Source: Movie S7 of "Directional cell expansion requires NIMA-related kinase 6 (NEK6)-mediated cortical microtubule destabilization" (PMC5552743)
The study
The authors ask how NEK6, a NIMA-related kinase, acts on cortical microtubules (those lying under the plasma membrane) during directional growth of plant cells. They use mutants, induced overexpression, live imaging and biochemistry.

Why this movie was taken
Earlier work had seen NEK6-GFP as particles associated with cortical microtubules, but how they behave on microtubules was unclear. Plants carrying NEK6-GFP were crossed to a microtubule marker line, mCherry-TUB6 (a tagged beta-tubulin). Epidermal cells of 4-day-old seedlings were filmed by spinning-disk confocal; the paper used hypocotyls and cotyledons and does not say which is shown here. Colours are swapped from the usual: microtubules (mCherry-TUB6) are green and NEK6-GFP is magenta. Single panel. Circles were added by the authors to mark microtubule ends they judged to be growing. One frame every 2 s, with the clock running from 0 to 118 s. Scale bar 2 µm.

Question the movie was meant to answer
Where is NEK6-GFP relative to the marked microtubule ends over time?

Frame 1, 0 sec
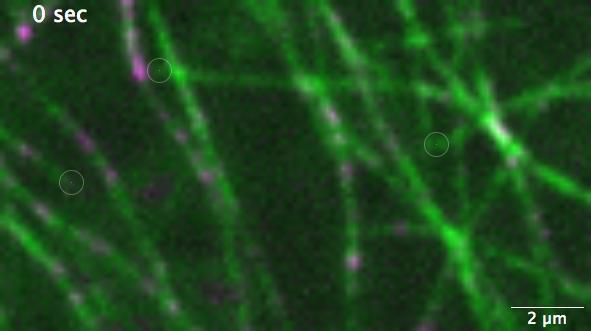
Just under the plasma membrane of a seedling epidermal cell, cortical microtubules form the array that, in growing plant cells, guides cellulose synthase and so helps set the direction of expansion. No centrosome organises them: in such arrays, new polymers usually start from γ-tubulin complexes on existing microtubules, and their plus ends switch between growth and rapid shrinkage. NEK6 is a kinase known from earlier work to phosphorylate β-tubulin and restrain abnormal epidermal outgrowth. If it rides growing ends, it could act during assembly; if it is absent there, it more likely acts on the lattice or on ends in another state.

Here most microtubules run roughly parallel, crossed by a few others, and mCherry-TUB6 is strongest where they overlap or probably bundle. NEK6-GFP sits along them as separate particles rather than an even coat, so binding is concentrated at particular sites. One NEK6-rich stretch ends in a strong accumulation near a marked position, beside a crossing microtubule, but the accumulation lies outside the circle. None of the three circles holds a clear NEK6-GFP particle, and tubulin inside them is faint or absent. A single frame cannot show which ends are growing, or whether the particles move or stay put.

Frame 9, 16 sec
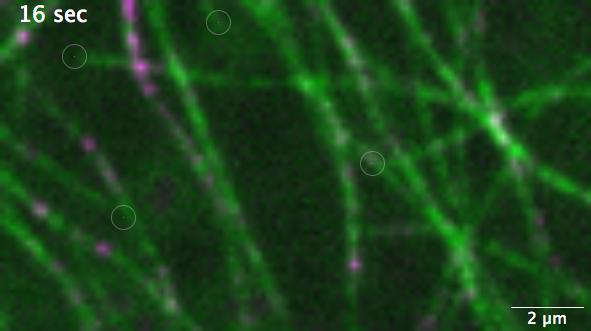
Three marked ends are growing, almost certainly plus ends by their speed: each advances about 1.7 to 2.4 µm in 16 s (roughly 6 to 9 µm/min). For two of them, new mCherry-TUB6 polymer is clear behind the tip; the lower-left one stays faint. A fourth end is marked from 12 s.

The sideways microtubule gives the best test. Around 4 to 6 s its tip meets the NEK6-rich microtubule, then continues beyond it, leaving the NEK6-GFP behind on the older polymer. Their brief overlap is therefore best explained by a crossing, not by the tip carrying the kinase. The end growing out of the strong junction also crosses a microtubule; at 16 s its circle holds weak mixed signal, but older polymer lies there too.

Several NEK6-GFP particles hold position while others brighten or fade, suggesting local binding and release on the lattice rather than tip tracking. So far, NEK6 does not look necessary at an end for it to elongate, though dim kinase could be missed.

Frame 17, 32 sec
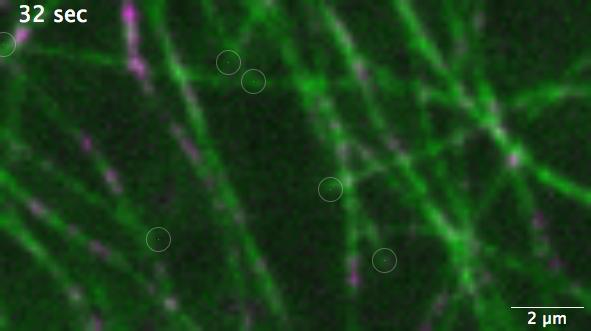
Growth continues at six marked ends, two more than at 16 s, while NEK6-GFP stays mainly on older lattice. The sideways microtubule elongates another 2 µm (about 7 µm/min) and now passes beside a second NEK6 particle, which was already there before the tip arrived. Two ends converge and appear to cross each other at 22 to 26 s, and both keep elongating without gaining a clear particle.

The end from the strong junction behaves differently. It reaches the thick, NEK6-decorated parallel microtubule at about 22 s, hardly advances until 26 s, then moves past. NEK6 at this crossing rises as the tip arrives and stays there after it has left, so the kinase may favour the new crossing, or the added lattice, rather than the tip. The older polymer could be a physical obstacle, though a chance pause is possible. Marked by 24 s, another end diverges from this older microtubule, perhaps after branched nucleation, but its origin is unclear.

Elsewhere NEK6 patches fade or strengthen along the lattice, and one shifts about 0.4 µm, so the particles are not strictly fixed. More ends now support elongation without detectable NEK6 enrichment.

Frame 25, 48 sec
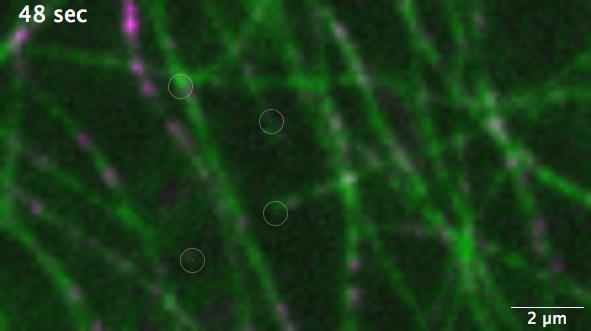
The marked ends keep assembling without gathering NEK6-GFP, even where they meet older polymer. The end from the strong junction, now past the thick parallel microtubule, lays down visible mCherry-TUB6 for another 1.6 µm (about 6 µm/min), while the strong mixed signal stays at the crossing. One of the two ends that had converged reaches the sideways microtubule at about 38 to 40 s, then turns and runs along it for about 1 µm, at least a brief alignment. If it stayed there, that would be zippering, a known route to bundled cortical arrays. The other passes across and grows more slowly, about 4 to 5 µm/min. Two tracked ends reach the field edge, so losing them is not evidence of shrinkage.

Elsewhere, a microtubule leading into a NEK6-decorated crossing loses about 1.2 µm of tubulin at 36 to 40 s, probably through shrinkage or severing, and an upper stub remains. NEK6 beside the gap is too faint to link it to this loss. One unmarked NEK6 particle on the thick microtubule shifts about 0.6 µm along it (about 2 µm/min), slower than the growing ends, and a second appears behind it; sliding, exchange or an unseen end could explain this.

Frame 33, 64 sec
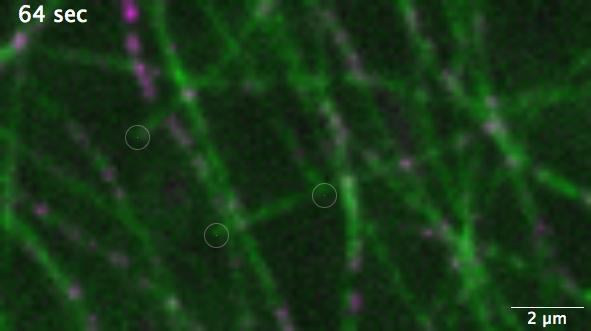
While growing ends still gather no clear NEK6-GFP, one of the parallel microtubules undergoes a long, rapid shrinkage. Its mCherry-TUB6 falls first near the crowded junction at its lower end at about 48 s, and the loss sweeps back along more than 5 µm by 64 s, about 20 µm/min. That order fits disassembly from one exposed end, probably a plus end. The loss reaches the middle crossing only at about 52 s, so it did not start with a cut there. NEK6 does not visibly ride the fast-moving edge. A particle at the middle crossing brightens around 54 s and stays, and NEK6 also persists above it, so here the kinase remains after polymer is lost.

Three marked ends advance 1.7 to 2.5 µm (about 6 to 9 µm/min). One leaves the sideways microtubule and slips between NEK6 particles. The end from the strong junction crosses an older microtubule and slows to about 5 µm/min. Behind it, its polymer loses about 1.4 µm next to the thick microtubule between 58 and 62 s, leaving a detached trailing end without clear NEK6. Katanin is known to cut crossing microtubules, whose lagging halves then depolymerise (PMC10095862), but severing here is a guess. On the thick microtubule, tubulin brightens progressively away from that crossing at about 7 µm/min, probably an unmarked end growing along it. The fourth marked end stalls at 54 to 60 s and is unmarked by 62 s.

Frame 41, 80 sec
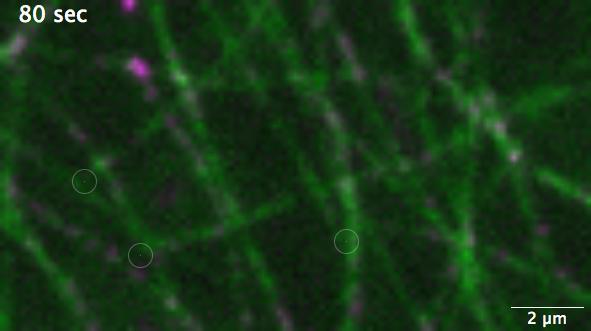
The NEK6-rich microtubule comes apart while growing ends elsewhere stay free of a clear NEK6-GFP particle. A gap near its far end widens from about 64 s to more than 1 µm at 80 s, because both edges draw back, at roughly 1 and 2 µm/min. NEK6 sits at both retreating edges, and faint mCherry-TUB6 withdraws with it. Two neighbouring particles on the lower edge join into one brighter accumulation at about 72 s. This fits a slowly shortening lattice that gathers kinase at its ends, though sliding particles cannot be excluded because tubulin is dim.

The leftmost marked end hardly moves until 68 s and then jumps 1.1 µm in 2 s, too fast for growth, so its dim tip was probably hard to place. It reaches a NEK6-decorated microtubule at 70 s, hardly advances until 74 s, then passes it, a second pause at older polymer. The end from the strong junction speeds up after 74 s, averaging 8 µm/min; NEK6 lies just outside its tip at 80 s, while its detached trailing end stays free of clear NEK6. The third end approaches the thick parallel microtubule at a shallow angle, so mixed signal there cannot be assigned to its tip.

The sideways microtubule dims near the NEK6-rich stretch to about half but can still be traced, so shrinkage is not clear.

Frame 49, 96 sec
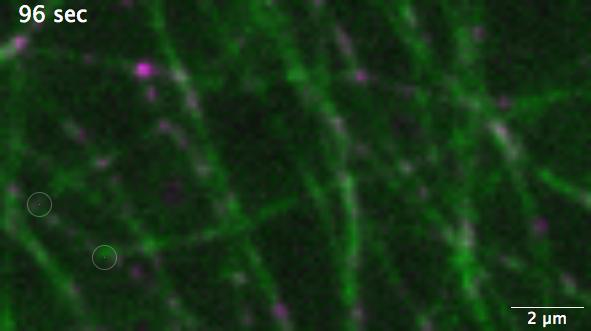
The growing ends still elongate without a persistent NEK6-GFP particle, and one again stalls at older polymer. The end from the strong junction barely advances until about 88 s where it meets a NEK6-decorated parallel microtubule, then crosses and grows at about 6 µm/min. Its tip now contains tubulin but no clear NEK6, which stays behind on the older lattice. The leftmost end keeps growing, averaging about 5 µm/min.

The third end follows the thick microtubule for another 1.5 µm (nearly 9 µm/min) by 90 s and passes a stationary NEK6 particle without carrying it off. Tubulin along that path had already strengthened before this end arrived and does not rise clearly behind it, so alignment rests on its path alone. It is unmarked from 92 s near the field edge.

In the NEK6-rich stretch, the upper retreating edge leaves the field by about 96 s. The lower edge stops at about 84 s where the sideways microtubule crosses, and its NEK6 becomes compact, as if the crossing halted shortening or captured the kinase.

Farther right, the older part of the polymer laid down from the strong junction has dimmed gradually and is hard to trace by 94 s, leaving a NEK6-rich spot. Shrinkage is possible, but focus and bleaching could also dim it.

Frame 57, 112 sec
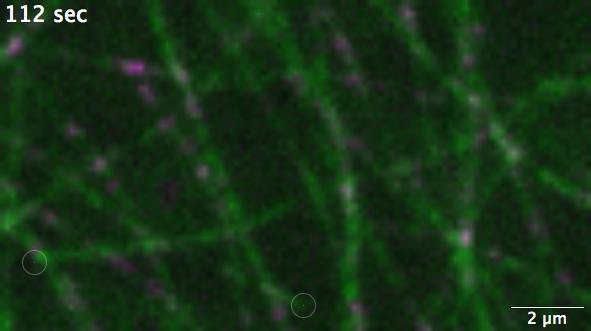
Growing ends keep elongating while NEK6-GFP stays on older lattice. The end from the strong junction extends about 1.9 µm (roughly 7 µm/min) and now reaches another parallel microtubule near the field edge. It has been followed since 0 s over about 11 µm, and the mCherry-TUB6 behind it runs back without a clear gap to the trailing end that detached earlier. One microtubule has therefore crossed several NEK6-decorated polymers without its tip keeping the kinase. The weak NEK6 beside the tip at 112 s lies on or near the older polymer.

A new end marked by 106 s starts over a NEK6-decorated microtubule, then diverges at about 9 µm/min, leaving the kinase behind. Branched nucleation is possible, but its origin is not resolved. The leftmost end is unmarked by 102 s beside an older microtubule at the field edge, so its fate is unknown.

The polymer that this leftmost end laid down still crosses the left of the field. One part of it has been dim since it formed and fluctuates between 104 and 112 s, while brighter parts on either side hold steady. It shows no clear shrinkage, and the NEK6 particle on it sits where it crosses an older microtubule.

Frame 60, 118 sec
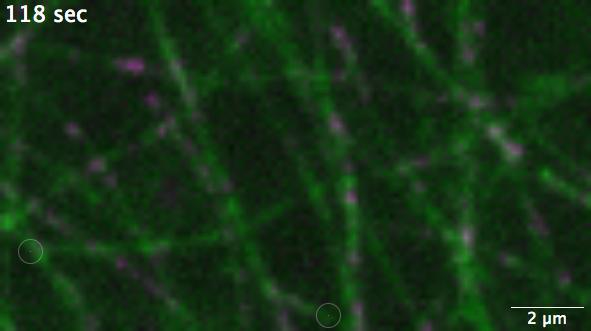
The movie ends with growing tips still building polymer while NEK6-GFP stays on older lattice. The newest end moves on another 0.75 µm (about 7.5 µm/min), and by 118 s mCherry-TUB6 links it back to the NEK6-decorated microtubule it left, with no clear kinase at the tip. The end followed from the strong junction slows to about 3 µm/min after reaching a parallel microtubule and drifts along it, so it may be hindered or turning. Weak NEK6 there cannot be separated from the older polymer.

The polymer laid down by the leftmost end can still be traced between its NEK6 particles, so it has not clearly been lost. In the NEK6-rich stretch, the lower particle shifts about 0.3 µm and becomes more compact, while the stronger one stays at the crossing where retreat had stopped.

Overall, growing ends elongate without lasting NEK6 enrichment, arguing against tracking of growing plus ends. NEK6 instead stays on older lattice and at crossings, and collected at the slowly retreating edges of one microtubule. That leaves a role in shrinkage open, but this movie shows only association with a few losses.

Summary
Cortical microtubules in this epidermal cell form a mostly parallel array that keeps remodelling as individual polymers grow, pause, cross and shrink. At 0 s, NEK6-GFP sits along mCherry-TUB6 polymers as discrete particles. From 0 to 48 s, the marked ends mostly elongate at 4 to 9 µm/min, passing NEK6-decorated polymers without carrying the kinase away. One end is followed for the whole movie over about 11 µm. Some ends hesitate at older polymer (22 to 26, 70 to 74 and 80 to 88 s) before crossing. One parallel microtubule shrinks back by more than 5 µm from 48 to 64 s, at about 20 µm/min, with no visible NEK6 on the moving edge. By 62 s the long-growing microtubule has also detached from a crossing behind it. From about 60 s the NEK6-rich microtubule comes apart slowly, with NEK6 at both retreating edges. At 106 to 118 s, a new end diverges from a decorated microtubule and leaves NEK6 behind. Overall dimming, probably partly bleaching, makes late losses harder to judge.

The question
NEK6-GFP lies mainly on older lattice, behind or beside the marked ends, and does not persistently follow them. For every marked end that can be judged away from older polymer, NEK6 at the tip is close to background and below that of typical polymer. Higher values are brief and occur where older, decorated polymer overlaps. In the companion movie S6, marked shrinking ends carry NEK6 well above typical polymer, so enrichment of that strength would have been seen here. For strong, lasting enrichment at growing ends, the movie answers clearly: there is none. It answers only partly for the mechanism: dim or brief binding could be missed, and the authors chose the ends.

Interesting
First, the NEK6-rich microtubule opens a gap at about 60 to 64 s. Its edges retreat at roughly 1 and 2 µm/min with NEK6 on both, and the lower one stops at a crossing at about 84 s. A slowly shortening lattice may gather NEK6, or particles may slide. Confidence in the redistribution is high, in shrinkage as its cause moderate, because tubulin there is dim. Photoactivated NEK6 with brighter tubulin could separate these.

Second, the fast shrinkage at 48 to 64 s shows no NEK6 on its moving edge, though particles persist along its path. NEK6 may collect only on slow ends, or may be too dim or brief on fast ones. Confidence in the shrinkage is high, in the absence of NEK6 moderate at one frame per 2 s. Faster imaging of fast and slow ends, with wild-type and kinase-dead NEK6, would test this.

Third, NEK6 rises at one crossing just as a growing end arrives at 22 s and pauses, and it stays after the end moves on. The kinase may favour new crossings, or older polymer may simply obstruct growth. Confidence in the rise and pause is moderate, in a NEK6 role low. Compare pauses at decorated and bare crossings, and in *nek6* mutants, using an EB1 marker.

